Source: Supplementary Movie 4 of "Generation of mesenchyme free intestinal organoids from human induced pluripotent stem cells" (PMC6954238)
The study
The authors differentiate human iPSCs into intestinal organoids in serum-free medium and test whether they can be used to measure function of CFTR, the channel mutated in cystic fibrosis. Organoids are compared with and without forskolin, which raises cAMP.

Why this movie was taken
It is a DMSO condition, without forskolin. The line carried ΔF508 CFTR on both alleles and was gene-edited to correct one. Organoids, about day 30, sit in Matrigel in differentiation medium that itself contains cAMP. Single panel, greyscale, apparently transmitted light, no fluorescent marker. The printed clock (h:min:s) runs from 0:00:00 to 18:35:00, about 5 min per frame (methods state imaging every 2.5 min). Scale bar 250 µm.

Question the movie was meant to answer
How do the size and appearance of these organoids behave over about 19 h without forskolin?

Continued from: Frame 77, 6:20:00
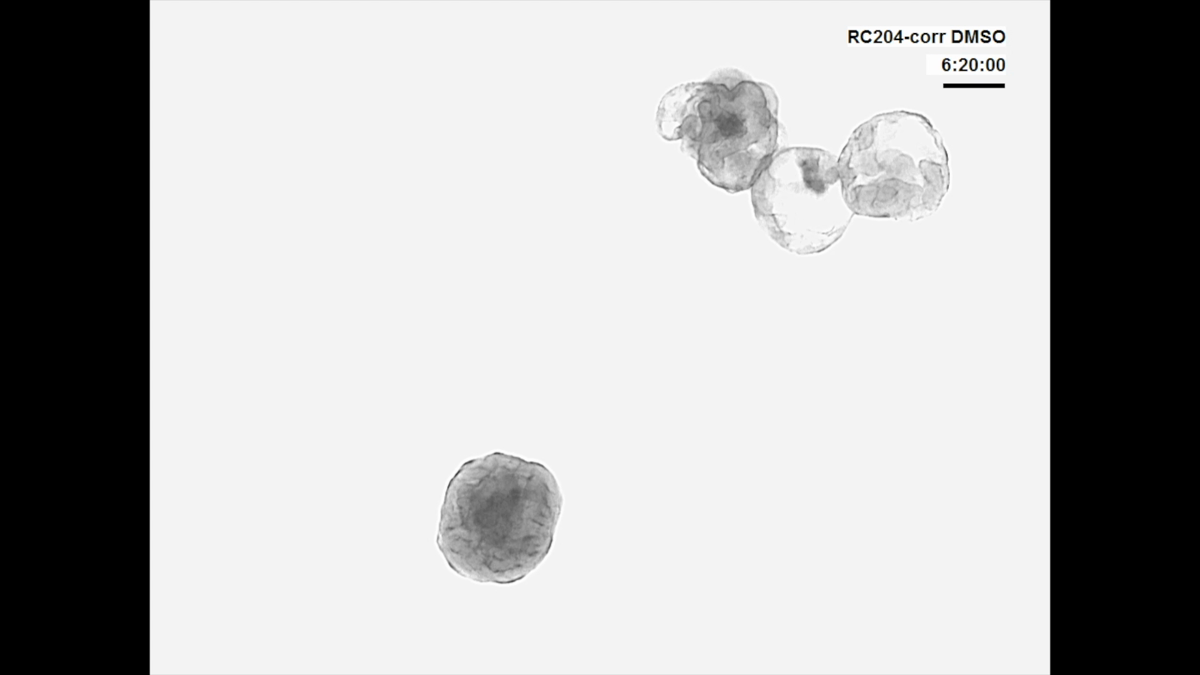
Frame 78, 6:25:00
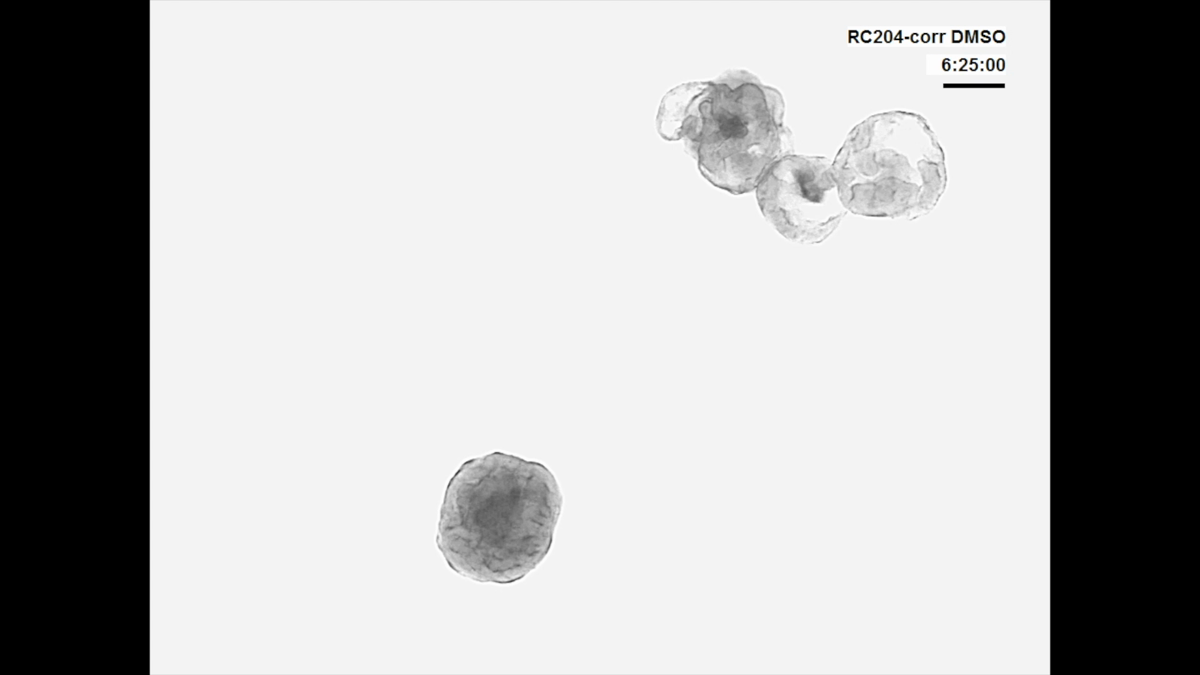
The small clustered epithelium abruptly loses much of the fluid it took hours to accumulate. Its outline shrinks by about 15 to 20% in these five minutes, which would mean roughly 40 to 50% less volume if depth followed. The lumen contracts, the wall becomes thicker and greyer as it recoils, and the attached dense mass tilts without shrinking. Slow absorption or reduced secretion would hardly empty it this fast, so the tense wall probably gave way at a junction or small tear and fluid escaped under pressure. Active contraction could help drive this, and no breach or expelled contents are visible. The small step loss ten minutes earlier fits a wall that was already close to giving way.

Both neighbours move slightly toward the shrinking organoid, while the isolated one stays still, so this is local movement rather than stage drift: they are probably attached to it or were being pushed apart by it. Neither neighbour clearly deflates, and the isolated epithelium remains collapsed. A second independent deflation suggests that size here reflects fluid retention as well as secretion.

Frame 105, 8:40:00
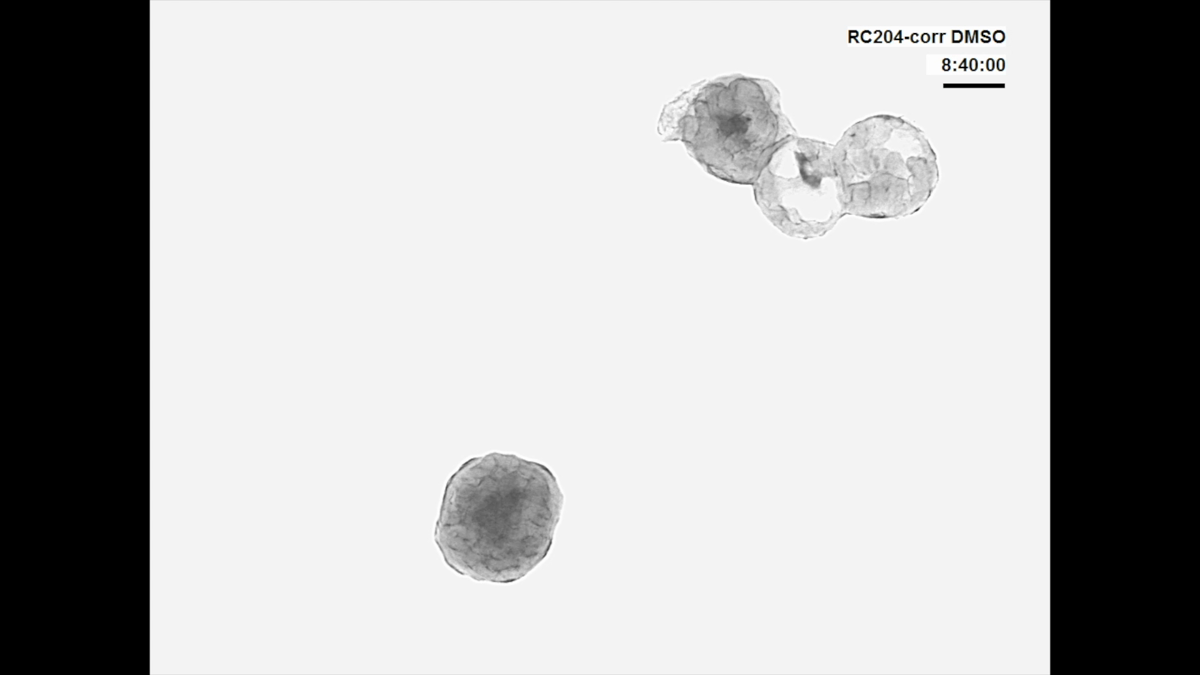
The small clustered epithelium seals and refills. It shrinks a little more by 6:50, then rounds up from about 7:10, and its lumen reopens while the attached dense mass stays the same size. By 8:40 it is roughly 15 to 20% taller than at 6:25, though still short of its earlier peak. Its leak was therefore temporary: the breach probably closed as tension fell, while secretion under the medium's cAMP continued. Fill, leak and refill point to a living, secreting epithelium limited by its barrier.

The largest organoid now deflates. Its side lobe stays a clear chamber until 8:20, then crumples by 8:40, as the body shortens by about 10% and darkens and its pale patches close. Losing both together suggests connected lumens or shared contraction; a leak is likely, though none is visible. The thin-walled organoid narrows by 5 to 10%, mostly after 7:55, with its lumen partly closing. This slower loss could be seepage, absorption or squeezing by its refilling neighbour.

The isolated epithelium stays collapsed, so it differs from the small one in resealing or in secretion.

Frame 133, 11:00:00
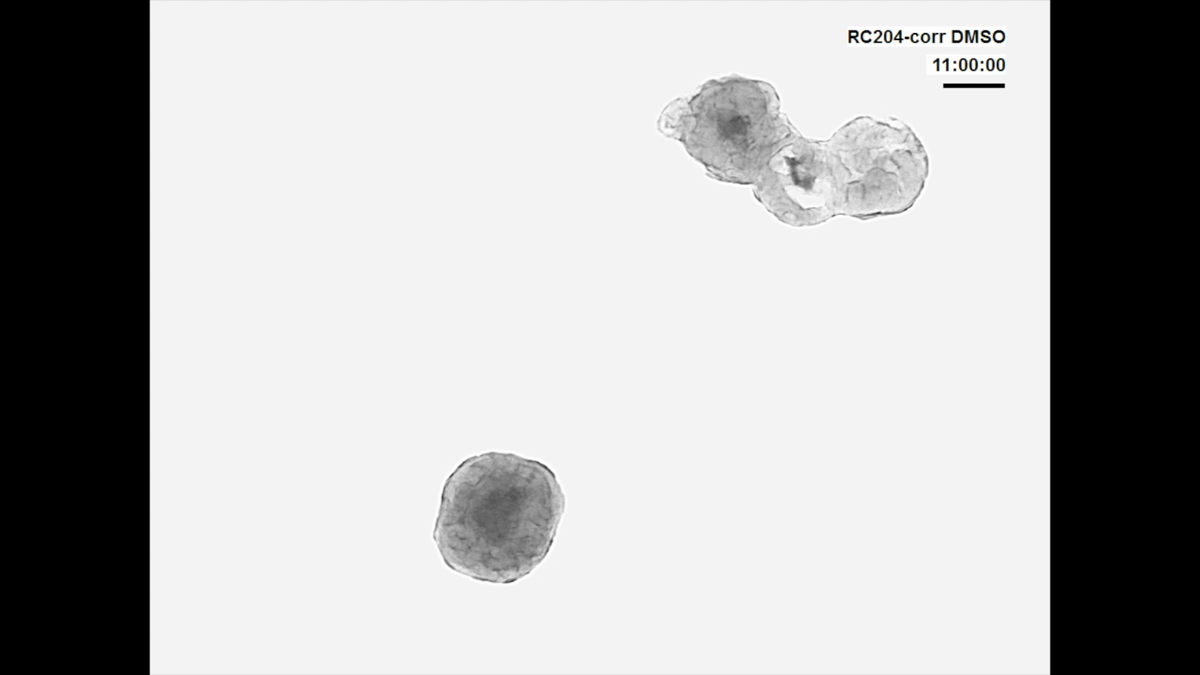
The small clustered epithelium drains again, this time gradually: it loses about 15% of its height over 140 minutes, with no abrupt step like the one at 6:25. Its lumen narrows as the surrounding wall thickens, and the attached dense mass turns and crowds the remaining space. Resealing therefore did not restore lasting retention. A small, persistent leak would fit, as would absorption or wall contraction outpacing a weakened secretion.

The thin-walled organoid shifts toward this shrinking neighbour, supporting attachment between them. Its own clear luminal patch closes mainly by 9:50, and its outline becomes less taut. Because it fails to reopen as the neighbour shrinks, squeezing now explains its earlier loss poorly. The largest organoid's side lobe contracts further while its body roughly holds its size, with a more uneven edge.

Slow losses across the cluster could reflect a shared fall in secretory drive, perhaps as cAMP wanes, but this is a guess. The isolated epithelium widens by at most 2 to 3% and shows no reopened lumen.

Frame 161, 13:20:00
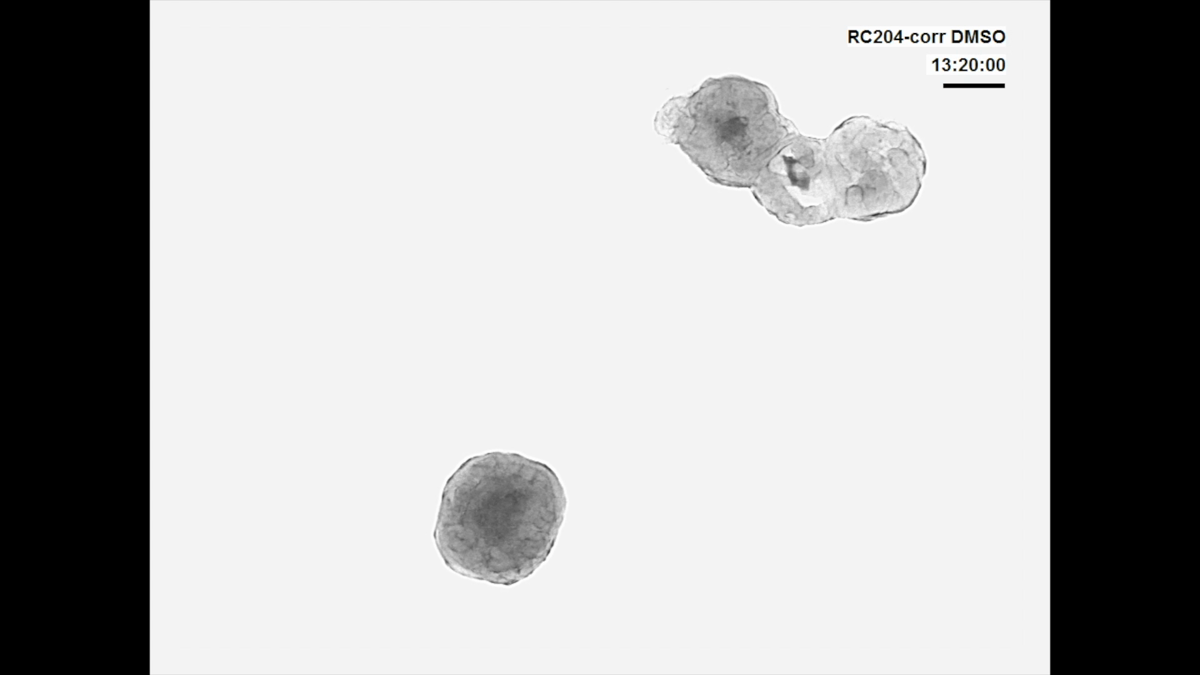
The epithelia settle into a near-steady state, with the slow losses across the cluster largely stopping and no sustained refilling. The small clustered organoid keeps almost the same height over 140 minutes, and its bright lumen stays open but narrows slightly around the attached dense mass. Remaining secretion may now balance leak and absorption, or the slack wall may no longer generate enough pressure to drive much fluid out. Either could produce this plateau, so it does not test my guess that cAMP is waning.

The thin-walled organoid keeps its overall size while its inner folds gradually sharpen and shift, as expected of an uninflated wall rearranging. The largest organoid's body becomes a little smoother and perhaps 2 to 4% longer, too little to establish refilling, while its side lobe stays small and looks more granular, possibly from crumpling or cell shedding. The isolated epithelium gains at most 1 to 2%, remaining dense with no reopened lumen.

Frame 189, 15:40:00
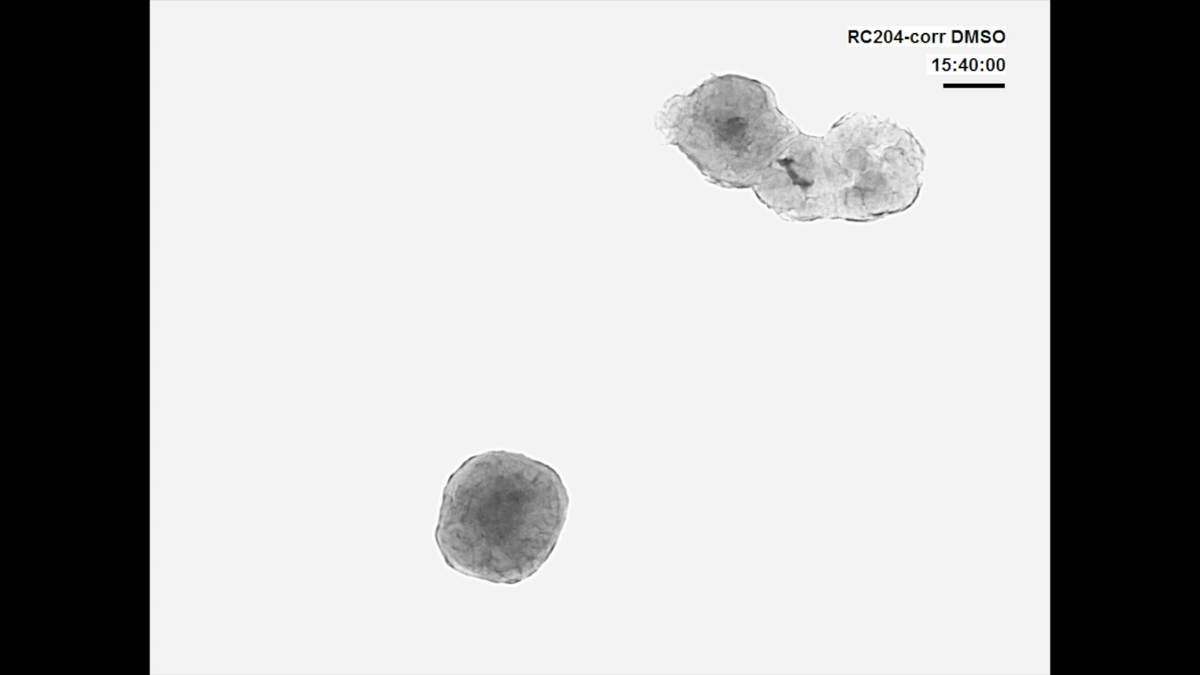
The small clustered epithelium loses its remaining open lumen, so the plateau I described at 13:20 was a pause in its draining rather than a balance between secretion and leak. Its bright lumen narrows steadily and is almost gone by 14:30, with only slivers later, while the outline shortens by just 5% or so. The walls therefore close inward and thicken as fluid leaves, through leak, absorption or contraction that outpaces secretion. The dense mass is squeezed into a thin, slanted strip, so it is probably deformable luminal material, such as shed cells or mucus, rather than firm tissue.

The notch between this organoid and the thin-walled one flattens into a nearly continuous edge, which suggests tighter adhesion or early fusion, though no shared lumen is visible. The thin-walled organoid keeps its size as its upper edge becomes more ragged, and the largest organoid's side lobe also frays, possibly from cell shedding. The isolated epithelium gains at most 2% in width and stays dense, without refilling.

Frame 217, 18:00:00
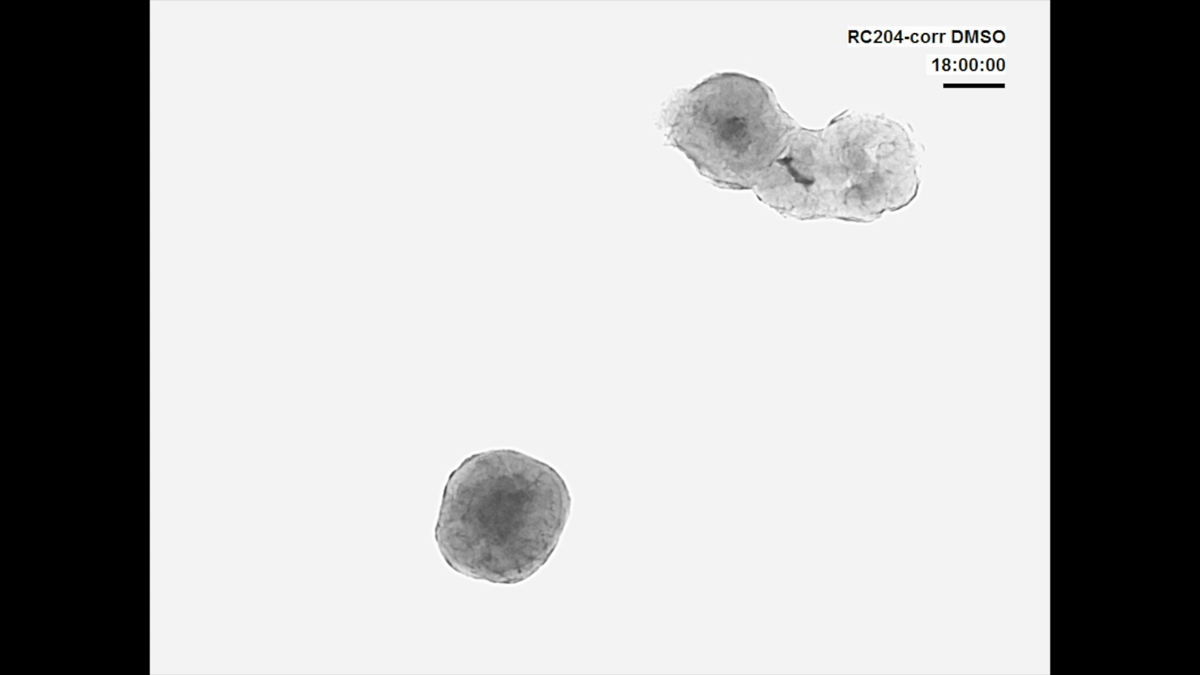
The cluster is now joining together rather than pumping fluid. The small and thin-walled epithelia share a thicker junction: the notch between them fills in gradually by roughly 20 to 30 µm, while the thin-walled organoid's far edge draws inward by 2 to 3% of its width. No lumen reopens at the junction, so adhesion and tissue rearrangement explain this better than refilling, as when tissue aggregates round up and fuse. A continuous epithelium or shared lumen is still not visible.

The small organoid stays drained, its dense luminal strip almost unchanged, so its emptying has largely run its course. The thin-walled organoid keeps only small angular pale gaps, while a sliver lifts from its upper edge. The largest organoid's side lobe grows fainter and more frayed, consistent with cell shedding or thinning, although its body remains smooth and intact. The isolated epithelium gains only 1 to 2% and stays dense, so secretion there, if any, still produces no retained lumen.

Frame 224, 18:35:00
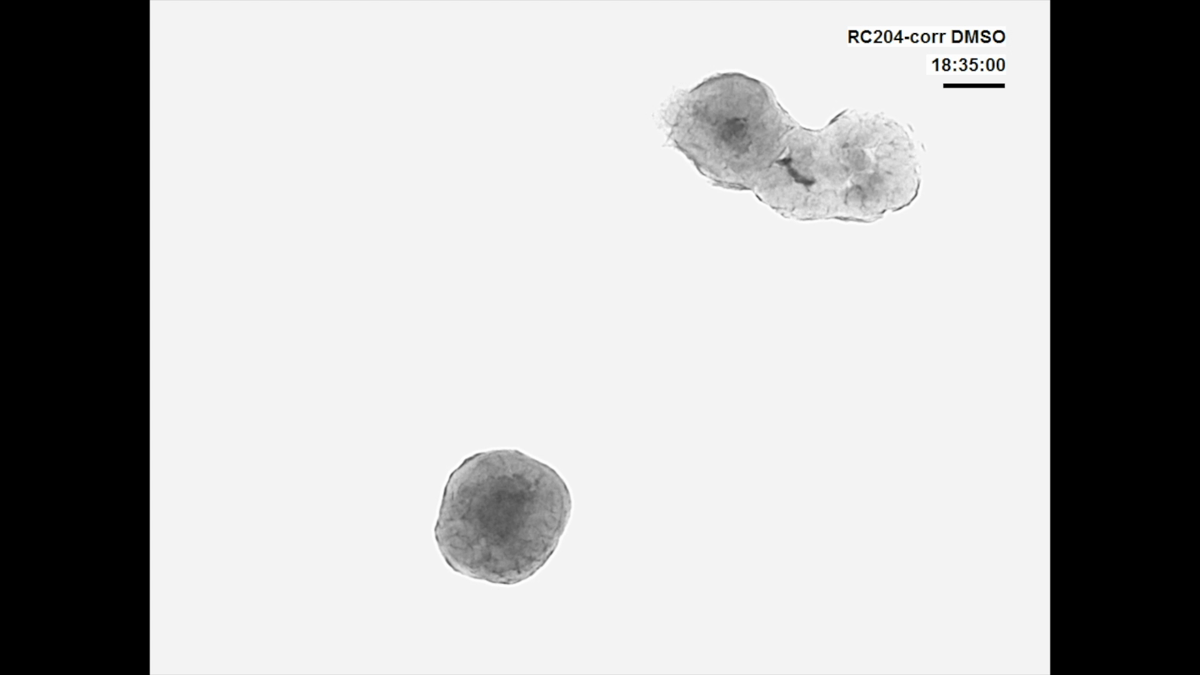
The movie ends with all four epithelia deflated and nearly steady, with no renewed net filling over these 35 minutes. The thin-walled organoid changes most: its angular pale gaps narrow further as grey, folded tissue closes around them, which fits wall rearrangement or slow fluid loss. The small organoid keeps its dense strip and closed lumen, and the notch at their junction hardly changes, so joining has slowed and fusion remains unproven. The largest keeps its smooth body and frayed lobe. The isolated epithelium stays dense and widens by 1% at most, ending nearly round at roughly 0.58 mm, within its starting range.

Over the whole recording, organoids filled without forskolin, probably driven by the medium's cAMP, but at different times, and none kept its gain. Final size therefore understates secretion: it reflects how well each epithelium holds fluid too. This movie alone cannot assign the secretion to CFTR, since CF intestinal organoids can also hold an open lumen without stimulation (PMC8699884), or show how much forskolin would add.

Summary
In intestinal epithelium, cAMP opens apical CFTR; chloride and bicarbonate enter the lumen and water follows. Volume then depends on secretion against leak, absorption and wall tension. The isolated organoid filled until about 1:55, then collapsed into dense, creased tissue: the loss built up over half an hour, peaked near 2:35 and levelled off by 2:45. The small clustered organoid filled steadily to 6:10, gave back 5 to 6% of its height in one step at 6:15, lost about 15 to 20% more within five minutes at 6:25, refilled by 8:40, then drained until its lumen was nearly closed at 14:30. The thin-walled and largest organoids filled modestly by 6:20; the largest deflated between 8:20 and 8:40, the thin-walled one gradually from about 8:00. Slow filling and fast loss fit secretion limited by a leaky barrier, most clearly in the small organoid; the gradual onset in the isolated one leaves contraction as a real alternative. No breach was seen. After 4:10 the isolated organoid's outline grew by about 12% in area without reopening a lumen.

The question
Partly answered. Without forskolin, these organoids do not swell steadily: they fill at different times, lose the fluid, and end dense or folded. Frames at 1:00 (isolated) and 4:10 (small) show filling; 2:25 to 2:55 and 6:25 show rapid loss; 18:35 shows no clear open lumen and no overall retained swelling. The isolated organoid ends wider but shorter, with about 4% less outline area than at the start. Dark round bodies, probably dissolving bubbles, hide tissue in three organoids during the first hour. Four organoids, three touching, cannot define a typical baseline.

The companion movies help. Their printed labels are exchanged between the two RC204 lines in the same way as here, so the corrected DMSO label is probably right. Corrected organoids with forskolin mostly stay thin-walled and enlarge, yet one drains to about two thirds of its outline area by 4:05 and then refills well past its starting size, so draining is not peculiar to DMSO. Control-line organoids in DMSO swell over 18 h, so baseline filling without forskolin can be retained. Uncorrected organoids in DMSO stay mostly dense but still enlarge slowly. Slow size gain therefore need not be CFTR secretion, and without a CFTR inhibitor its contribution here cannot be measured.

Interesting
1. The small organoid fills, gives way in two steps and refills (6:10, 6:15, 6:25, 8:40). Its barrier may open under tension and reseal, so final size would understate secretion. Repeated filling is clear; the leak is only likely. Luminal dextran, a junction reporter and faster imaging, with and without myosin inhibition, would separate leak from contraction.

2. The small and thin-walled organoids join as they deflate (11:00, 18:35). Slack walls may adhere more easily, possibly starting fusion; chick intestinal organoids that touch do fuse, and a ROCK inhibitor prevents it (PMC6514079). Closer contact is clear; fusion is unproven. Differently labelled organoids, basement-membrane staining and dye injected into one lumen would test it.

3. The isolated organoid slowly widens after collapse without a visible lumen (4:10 to 18:35), and it darkens as it widens, whereas its earlier fluid filling opened pale areas. Added tissue, thickening or cells gathering inside therefore fit better than fluid in hidden lumens. The clustered organoids darken too and dense uncorrected organoids also enlarge, so growth or ageing of the tissue may be general. Three-dimensional imaging with a membrane dye, EdU and a death marker would distinguish these, and CFTR inhibition would test whether any filling depends on the channel.

